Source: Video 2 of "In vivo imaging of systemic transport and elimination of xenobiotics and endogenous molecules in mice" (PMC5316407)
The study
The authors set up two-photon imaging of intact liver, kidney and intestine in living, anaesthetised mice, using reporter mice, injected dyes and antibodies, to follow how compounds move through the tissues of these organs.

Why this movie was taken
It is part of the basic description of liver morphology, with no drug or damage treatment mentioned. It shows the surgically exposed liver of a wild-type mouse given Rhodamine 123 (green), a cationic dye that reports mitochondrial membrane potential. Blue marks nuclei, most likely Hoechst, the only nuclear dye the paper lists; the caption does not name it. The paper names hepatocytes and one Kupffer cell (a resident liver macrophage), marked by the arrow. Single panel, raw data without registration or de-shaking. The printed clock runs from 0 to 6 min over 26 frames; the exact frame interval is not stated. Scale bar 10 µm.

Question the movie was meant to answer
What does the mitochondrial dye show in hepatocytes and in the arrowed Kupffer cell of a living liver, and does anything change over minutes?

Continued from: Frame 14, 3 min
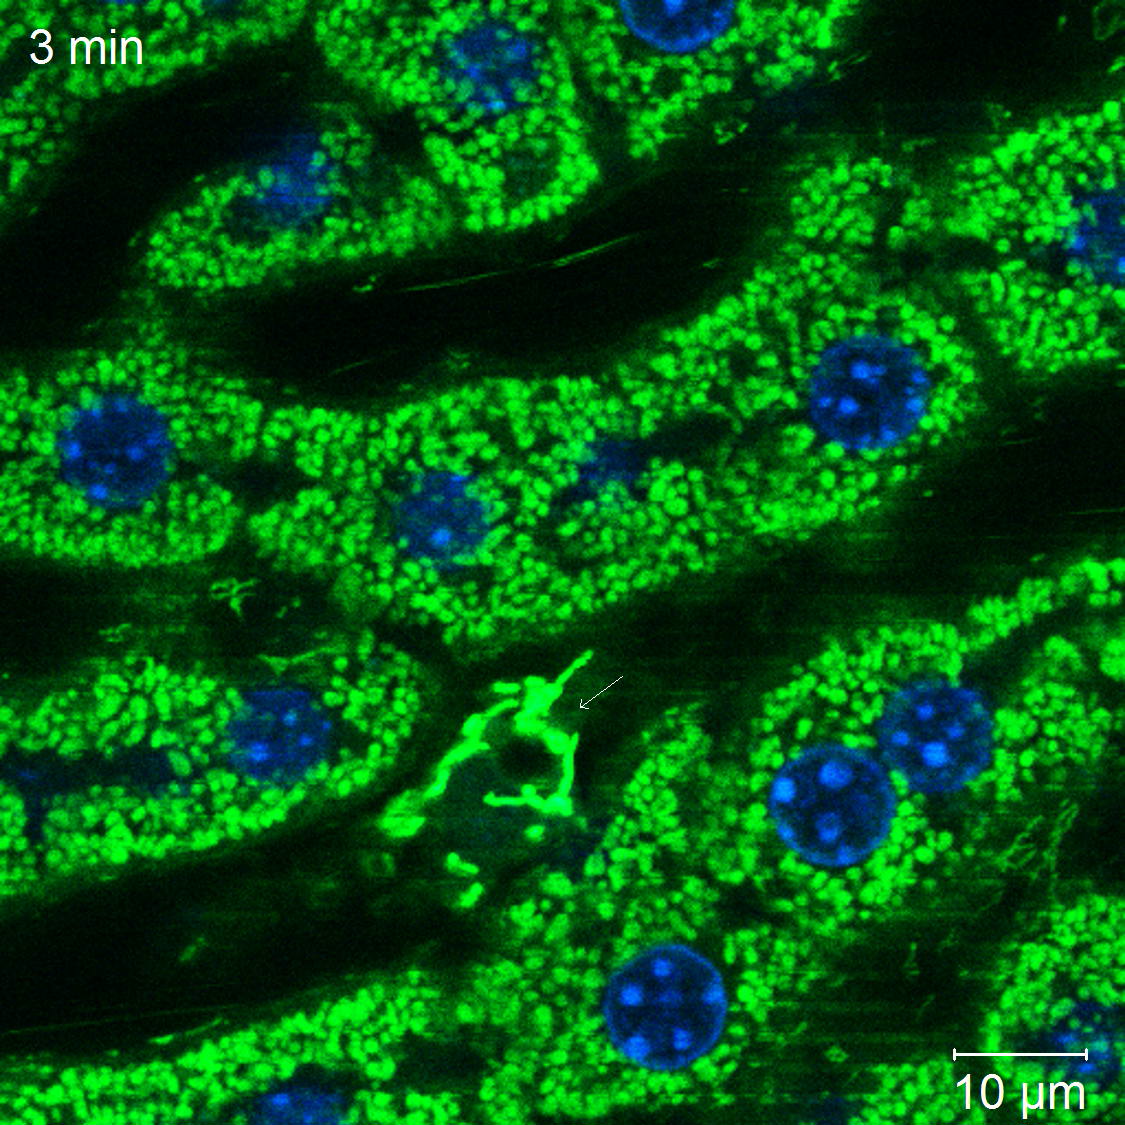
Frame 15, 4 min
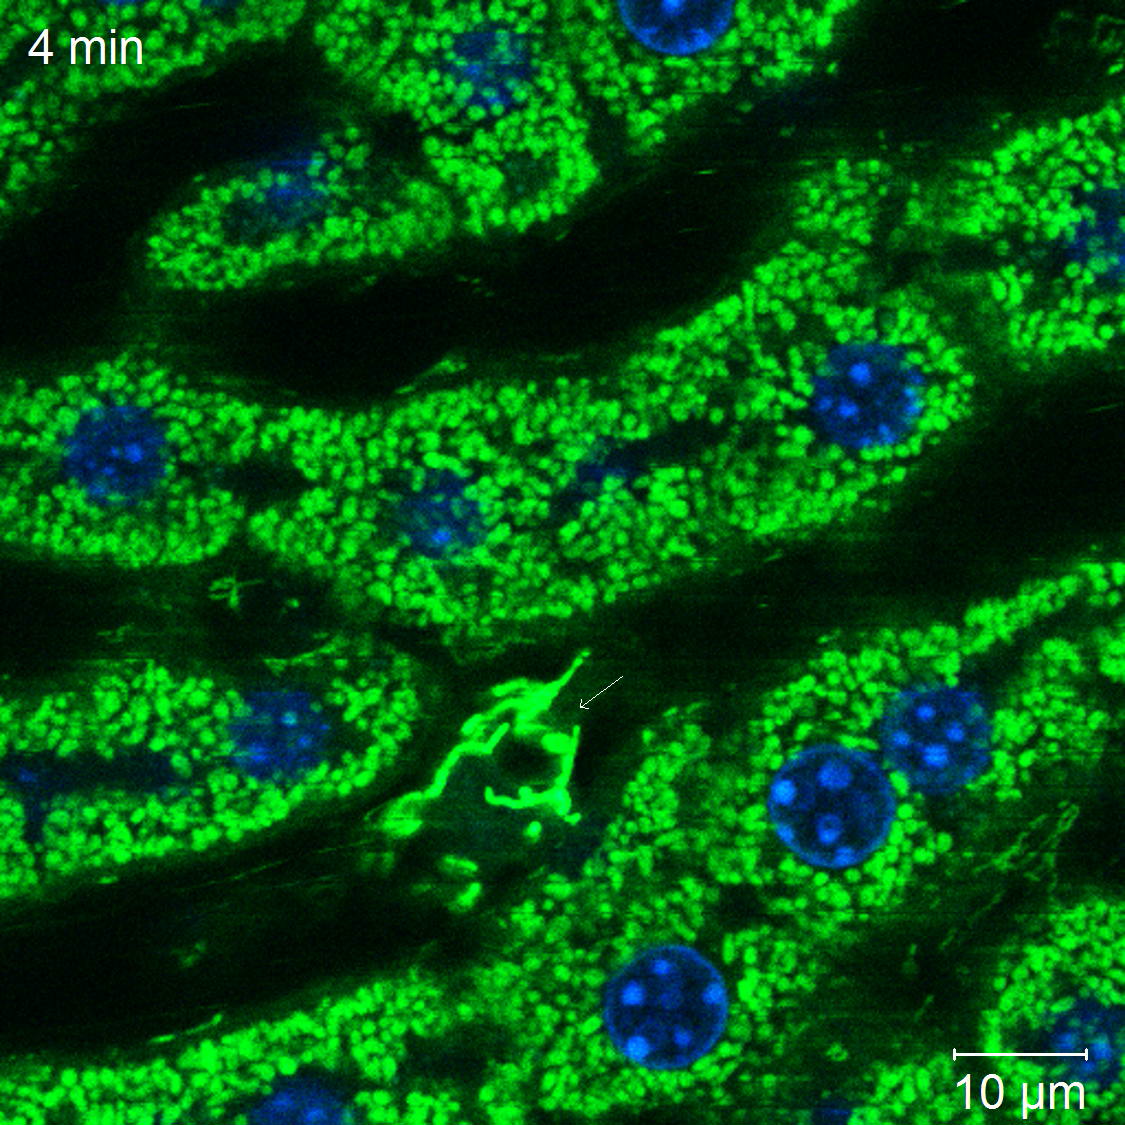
The Kupffer cell is spreading and branching its mitochondrial array while keeping it charged. The compact upper bundle has opened into several roughly parallel strands that converge on a tapered tip beside the sinusoid. The side strand now shows a short spur toward the dark space, and the bent strand's free end turns slightly upward while its thick end stays in place. Mitochondria sliding along microtubules could produce this, though the spur may only have come into plane, so it isn't proof of branching or fusion.

The tissue shift here is uneven. The hepatocyte nucleus in the plate above shrinks and mitochondria encroach on its edge, while the nucleus just below the macrophage keeps its size and chromatin pattern. A tilting or deforming liver would do this, so no single nucleus is a full control for the macrophage's depth.

The dark space persists at similar size, consistent with a stable vacuole. Hepatocytes keep densely loaded, separate mitochondria, with no visible loss of potential.

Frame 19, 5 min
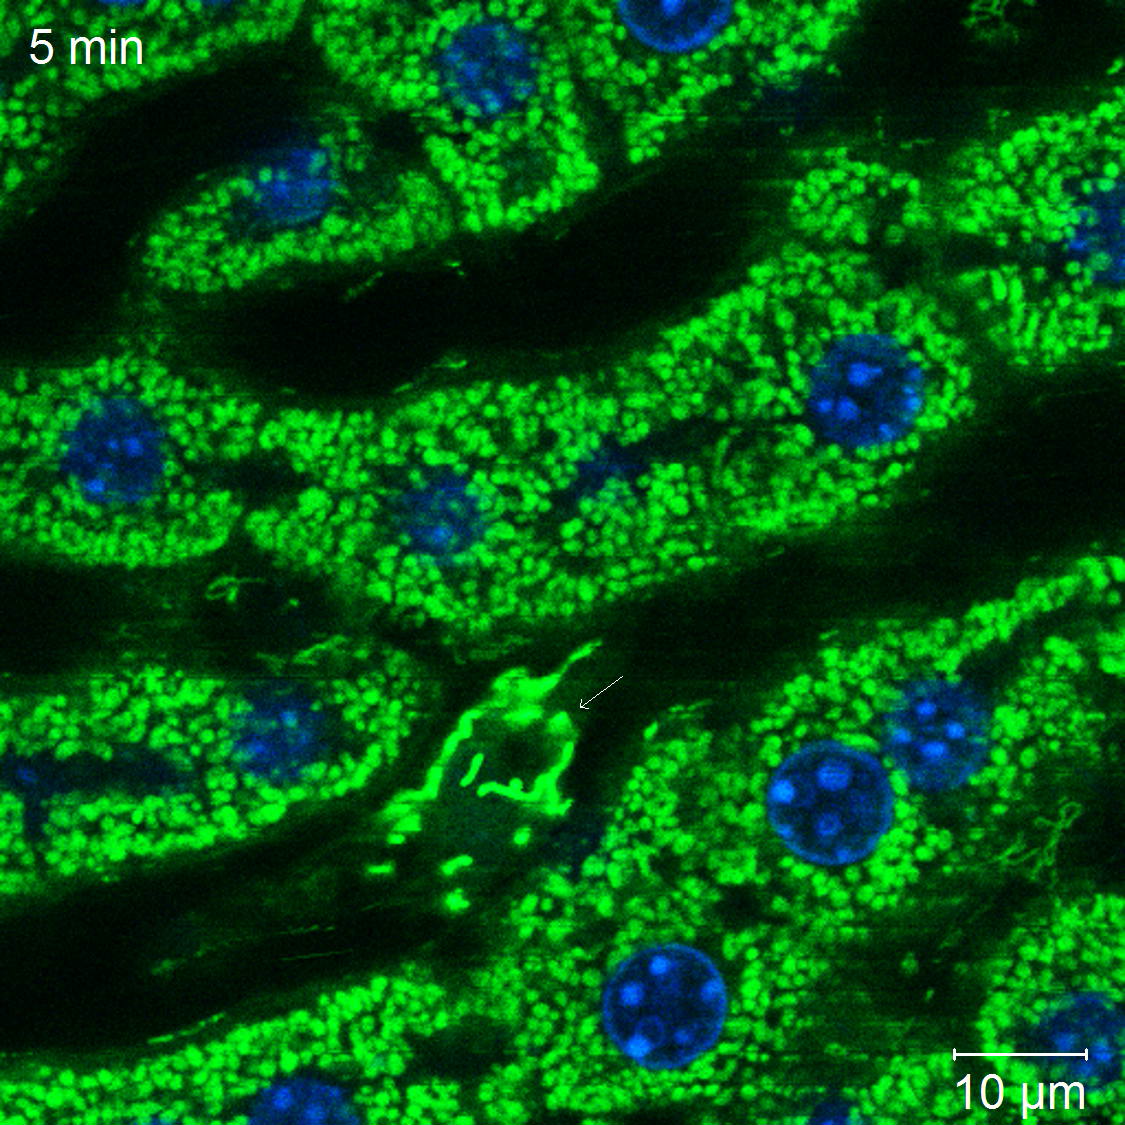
The Kupffer cell appears to release a short mitochondrion from its side strand. The spur seen earlier first stretches along the rim of the dark space while still joined to the side strand; in the next scan that bridge is gone and a free rod about 2.5 µm long stands near its base. The rod then drifts down through the cytoplasm, about 1 µm in two scans and roughly 3 µm from where the spur lay, toward the bent strand's free end. The gap persists over several scans and the rod travels, so scan banding alone does not explain it. The rod keeps its Rhodamine 123, so it stays charged. Fission followed by transport along microtubules would give this, but the spur may only have overlapped the side strand, or the rod may have come from another plane.

The upper bundle closes into a softer, more compact mass and the dark space loses its sharp rim, while small rods at the cell's lower edge sharpen. A tilted focal shift probably explains much of that, rather than vacuole collapse or depolarisation.

Mitochondria cover the nucleus in the hepatocyte plate above and then clear again, which also fits tissue motion. Hepatocyte mitochondria remain strongly charged.

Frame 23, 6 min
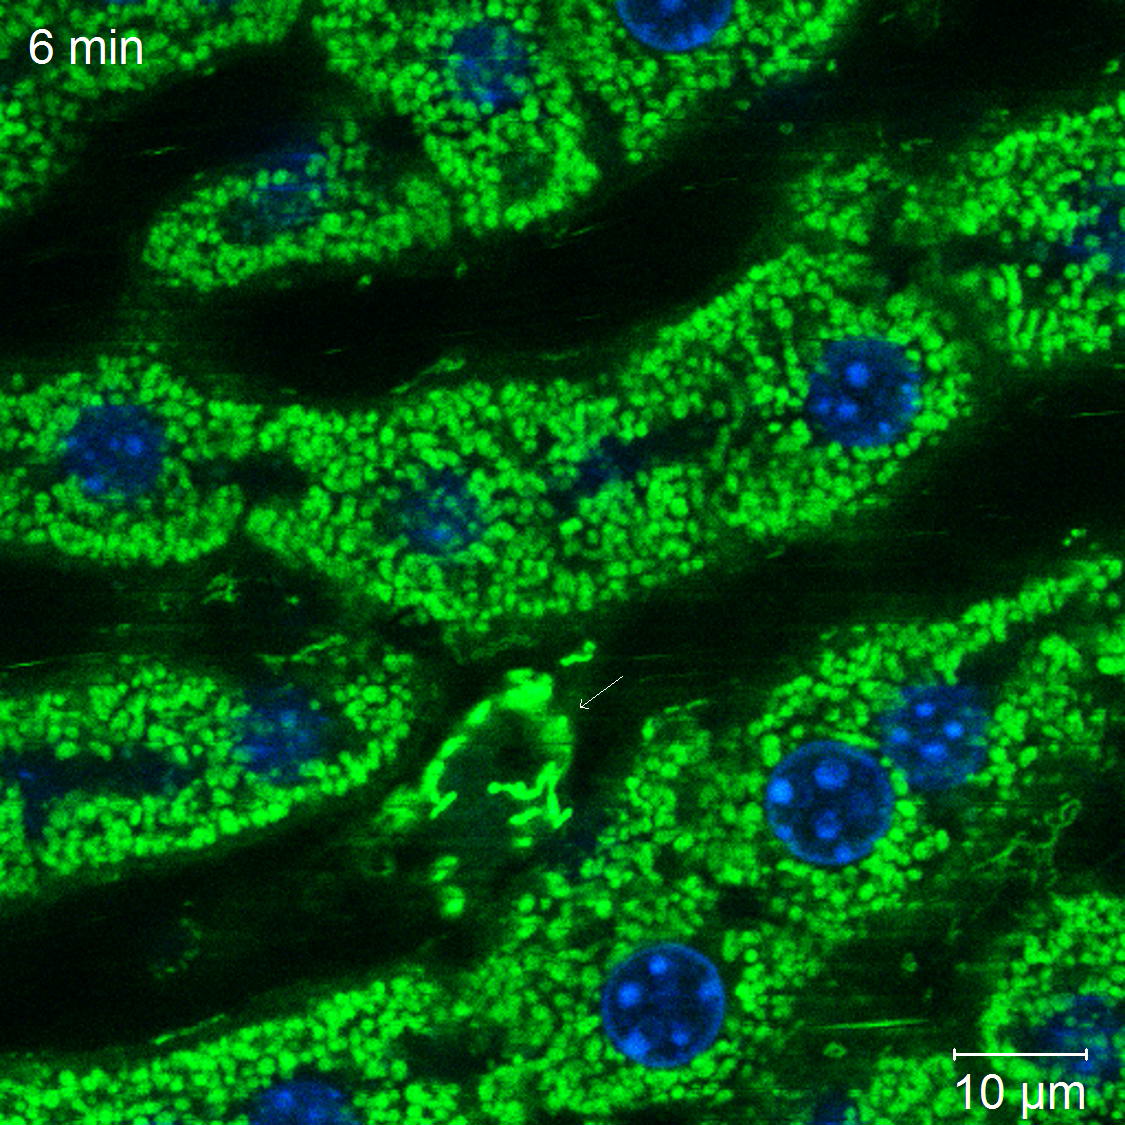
The Kupffer cell moves its free, still-charged mitochondrion further on the same course, across the cell and toward the lower end of the side strand. The short rod tilts as it travels 3-4 µm in about a minute. On the way it passes end to end with the bent strand's free end, almost touching it for one scan, then separates and comes to lie against the side strand. This progress is one-way and slow, roughly 0.05 µm/s, far below the 1 µm/s or so that a mitochondrial motor adaptor can reach in vitro (PMC8319186). Stop-and-go microtubule transport or shifting cytoplasm could both give it. Its travel strengthens the view that it is separate, but doesn't show that fission made it.

The bent strand's free end pulls back slightly, and a short piece appears below it near the anchored end, either a side branch or a neighbour entering the plane. The tapered tip, joined to the upper bundle at first, stays apart for the last three scans. Fission is possible, but several hepatocyte nuclei shrink or fade, so the link may have left the plane.

In a probable sinusoid-lining cell, two groups of thread-like mitochondria become linked by a thin bridge, so rearrangement isn't confined to the macrophage, though refocusing could contribute.

The dark space regains a sharp rim before softening again, which supports a persistent vacuole rather than collapse. Hepatocyte mitochondria remain charged, and streaks in the sinusoids suggest continuing blood flow.

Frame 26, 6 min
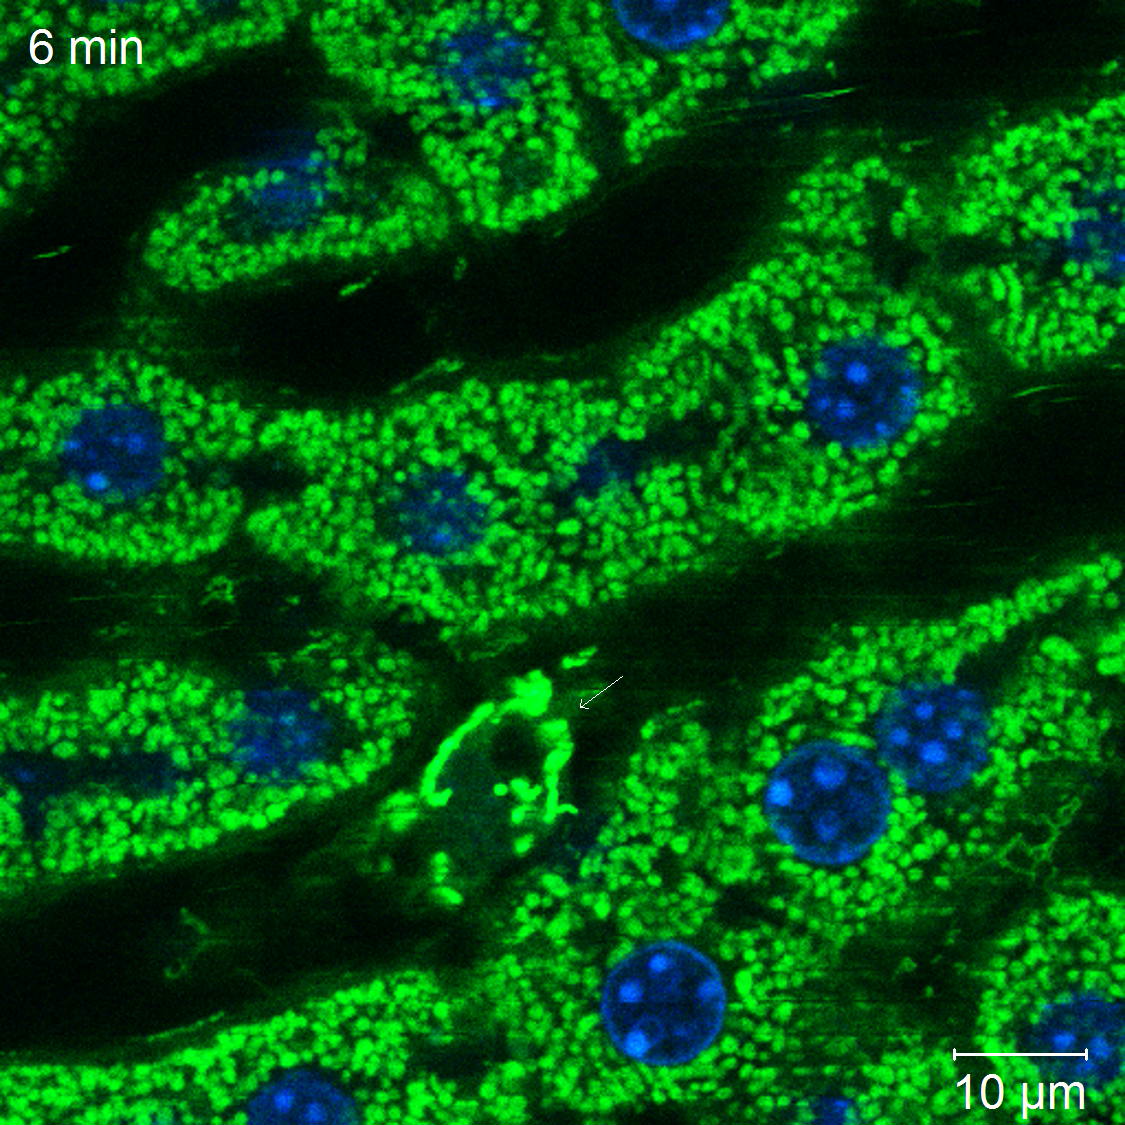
The Kupffer cell ends the movie with its mitochondria still charged and changing shape. Its bent strand shortens over several scans, and in the last one becomes a round bead and a knobby piece, apart from the strand along the cell edge. Fission would give this, but with no later scan, a folded strand partly leaving the plane is equally possible. The free rod stays where it met the lower end of the side strand and now looks like a small hook on it, which could be fusion or only lasting contact, so its earlier release may have been temporary.

The edge strand and side strand run more continuously in the last scan, and the dark space is sharply rounded again, consistent with a lasting vacuole. The nuclear-dye tint beside it strengthens again, as it has whenever the plane returned to this level; a nucleus just out of plane would do this, though the cytoplasm's own fluorescence is not excluded.

Across six minutes, hepatocytes keep dense, charged mitochondria with no visible depolarisation, while the Kupffer cell stays in place and moves its mitochondria. Hepatocyte Rhodamine 123 signal slips by about 8%, but the nuclear dye falls by a similar amount, so bleaching or focus probably explains it. Streaks in the sinusoids suggest blood still flows. A faint cell in the sinusoid below, visible since about 3 min, keeps its place while they pass, so it is probably attached or part of the lining.

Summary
Hepatocytes form plates beside blood-filled sinusoids and keep a negative mitochondrial matrix through respiration, so cationic Rhodamine 123 gathers in their many separate, round to short-rod mitochondria. This pattern holds from 0 to 6 min. The Kupffer cell, sitting in a sinusoid, also keeps charged mitochondria, but fewer, longer and more mobile ones. At 0 min they look like compact, partly branched bodies. By 2 min one extends as a straight strand about 8 µm long; near 3 min it bends, hooks and re-extends, while an arm from its thick end helps to ring a dark space. From 4 min a rod about 2.5 µm long lies free in the cytoplasm; it drifts one way at about 3 µm per minute, nearly touches the bent strand at 5 min, and comes to rest against the side strand between 5 and 6 min. At the end the bent strand appears as a bead and a knobby piece. Motors on microtubules or shifting cytoplasm could drive this. The liver also moves in depth, so some apparent breaks and dimming are not biological. The dark space persists, and streaks in the sinusoids suggest continuing blood flow.

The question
The movie answers partly. Rhodamine 123 shows polarised mitochondria in both cell types: dense and separate in hepatocytes, sparse and elongated in the Kupffer cell. Hepatocytes show no visible loss of potential in any frame from 0 to 6 min; their signal falls only about 8%, much like the nuclear dye, so bleaching or focus probably accounts for it. The Kupffer cell does change: its mitochondria move and reshape, clearest at 2, 3, 4-5 and 6 min, while it stays in place. Its brightest mitochondria may dim more, by about a fifth judged from their probable spill into the nuclear-dye channel, but they saturate the Rhodamine 123 signal and shift in focus. Small changes in potential can't be excluded, because the dye is uncalibrated and there is no depolarising control. Depth shifts also leave fission and fusion unproven. One Kupffer cell cannot speak for all.

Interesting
1. Mitochondria form strands in the Kupffer cell and threads in probable sinusoid-lining cells, where two thread groups become bridged after 5 min, but stay short in hepatocytes. This could reflect different fission-fusion balance or crowding. The contrast is clear; its cause is a guess. Cell-specific mitochondrial reporters, with fission (Drp1) or fusion (mitofusin) genes deleted in one cell type, could test it.

2. A dark space about 3-4 µm wide stays beside the Kupffer cell's nuclear-dye tint, nearly ringed by mitochondria. It could be a vacuole or phagosome with mitochondria gathered around it. Its persistence is fairly sure, its identity is not. Injected fluorescent particles and a lysosomal dye would show whether it takes up cargo or acidifies.

3. The Kupffer cell's free rod travels one way, about 6 µm in two minutes counted from the spur it seems to come from, and then joins or touches another part of the side strand. At roughly 0.05 µm/s it is far slower than a mitochondrial motor adaptor can move in vitro, about 1 µm/s (PMC8319186), so it could be stop-and-go microtubule transport or drift with the cytoplasm. Movement is likely; fission and fusion are uncertain. Fast z-stacks would separate breaks from depth shifts, photoactivated matrix GFP would show content sharing, and local microtubule disruption would test transport.

